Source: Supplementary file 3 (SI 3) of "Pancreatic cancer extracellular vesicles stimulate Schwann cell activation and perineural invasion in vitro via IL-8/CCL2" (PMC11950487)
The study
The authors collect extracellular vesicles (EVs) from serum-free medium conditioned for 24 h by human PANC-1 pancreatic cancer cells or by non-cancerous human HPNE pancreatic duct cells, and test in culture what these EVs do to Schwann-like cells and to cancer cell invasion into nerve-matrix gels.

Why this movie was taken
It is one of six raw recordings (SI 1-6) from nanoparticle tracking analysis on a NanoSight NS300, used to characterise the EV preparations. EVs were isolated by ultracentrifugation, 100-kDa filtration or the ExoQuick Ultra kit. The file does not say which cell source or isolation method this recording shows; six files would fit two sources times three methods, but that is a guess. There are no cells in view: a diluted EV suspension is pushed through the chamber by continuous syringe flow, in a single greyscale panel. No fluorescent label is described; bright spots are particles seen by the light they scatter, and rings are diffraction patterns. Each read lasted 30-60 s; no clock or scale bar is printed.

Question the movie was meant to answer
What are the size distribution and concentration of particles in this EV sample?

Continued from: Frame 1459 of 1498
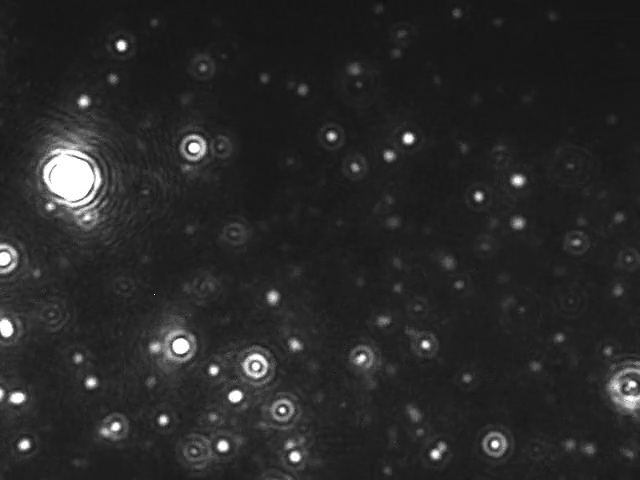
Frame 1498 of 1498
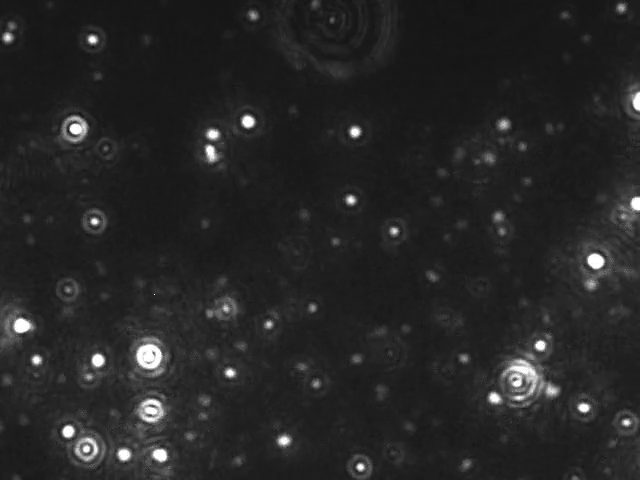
The flow carries the giant scatterer out, and its departure settles the open question about its small companion. That spot runs ahead of the giant and leaves first, while the ringed particle at its flank exits after it, so neither was attached. The giant collapses to a speckled patch at the edge, probably through turning as well as clipping by the field. Its removal unmasks the dim vesicles there.

Shear and diffusion keep rearranging the rest. In mid-field, one particle catches two others, forms a loose triangle, then overlaps one of them. The bright particle and its companion beyond the giant's path end merged after briefly reopening, which shows no binding.

New masks arrive meanwhile: the broken-ringed scatterer advances at about nine-tenths of typical drift, its rings fading and recovering on the way, saturated bodies enter upstream, and a very broad halo, probably a large scatterer far from focus, appears at the margin.

The recording ends with a heterogeneous, mostly unbound suspension. Size and concentration still depend on drift-corrected tracking, and scattering alone cannot confirm which particles are EVs.

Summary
The system is a suspension of cell-derived vesicles and co-isolated material. The particles are passive: syringe flow carries them while water collisions displace each one independently. Frame numbers give the times, as no clock is shown. Typical drift is about 4 pixels per frame, so most particles cross the field in about 160 frames. After drift is removed, neighbours' steps are uncorrelated, as diffusion predicts. Each particle tends to keep its own speed, and ringed, defocused ones are on average slower, so the flow is also layered by depth. Many apparent pairs separated, including the trio below the giant (frame 82) and the ringed companions (frame 106), so most overlaps were not firm binding. The first giant scatterer, probably an aggregate, held about half typical drift and left between frames 175 and 244. By frame 433 the flow had replaced nearly all the particles, and it kept doing so. Large scatterers returned at frames 604-1195, and another giant entered near 1243 and left near 1486, at about 70% of typical drift. Large bodies flared and dimmed reversibly, often within three frames. Particles in view together did not brighten in step, nor did particles crossing the same place, so tumbling of each body is likelier than laser fluctuation, fixed uneven light or growth.

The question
The movie answers this only partly. It shows a mixed sample: frames 1, 433, 1006 and 1498 each hold roughly a hundred bright spots (some of them fringe peaks), from dim to saturated, with rare very large scatterers. Independent motion confirms that the raw diffusion signal is present. By eye, however, I cannot give a diameter distribution. Brightness depends on depth and orientation as well as size, and sizing needs drift-corrected tracks, scale, frame rate (about 25 per second if this was a 60 s read), temperature and viscosity. Concentration needs the illuminated volume and dilution factor; glare also hides dim particles (frames 130 and 1384). One published protocol advises about 20-60 particles per field (PMC3760643), so crowding may also hinder tracking here. Scattering cannot identify EVs, and cell source and isolation method remain unknown.

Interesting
First, rare giant scatterers appear early (frames 1-244) and late (1243-1486). At least two of the sister recordings also contain large saturated scatterers. They could be EV aggregates, large vesicles, cell debris or isolation residue; tracking cannot tell an EV aggregate from a large EV (PMC3760643). I am confident they are exceptional scatterers, but not what they are. Electron microscopy, particle-free controls and comparison across isolation methods would test this.

Second, a bright doublet crossed from about frame 961 to 1102 with its two spots at a fixed small spacing and roughly in line with the flow, while many other pairs separated. It looked fused only when saturated. It may be EVs stuck together, one irregular particle, or one body giving two interference lobes; my confidence that it is not a chance overlap is moderate to high. Stopped-flow tracking would test whether the alignment needs flow, a dilution series would test chance overlap, and cryo-EM would show membranes.

Third, one particle repeatedly changed between spots, bars and crescents while travelling as a unit (frames 10-166). It may be a small cluster or a non-spherical vesicle; tumbling is likely, with defocus contributing. Polarised scattering with focal control would test shape, and membrane dye with detergent would test for vesicles.

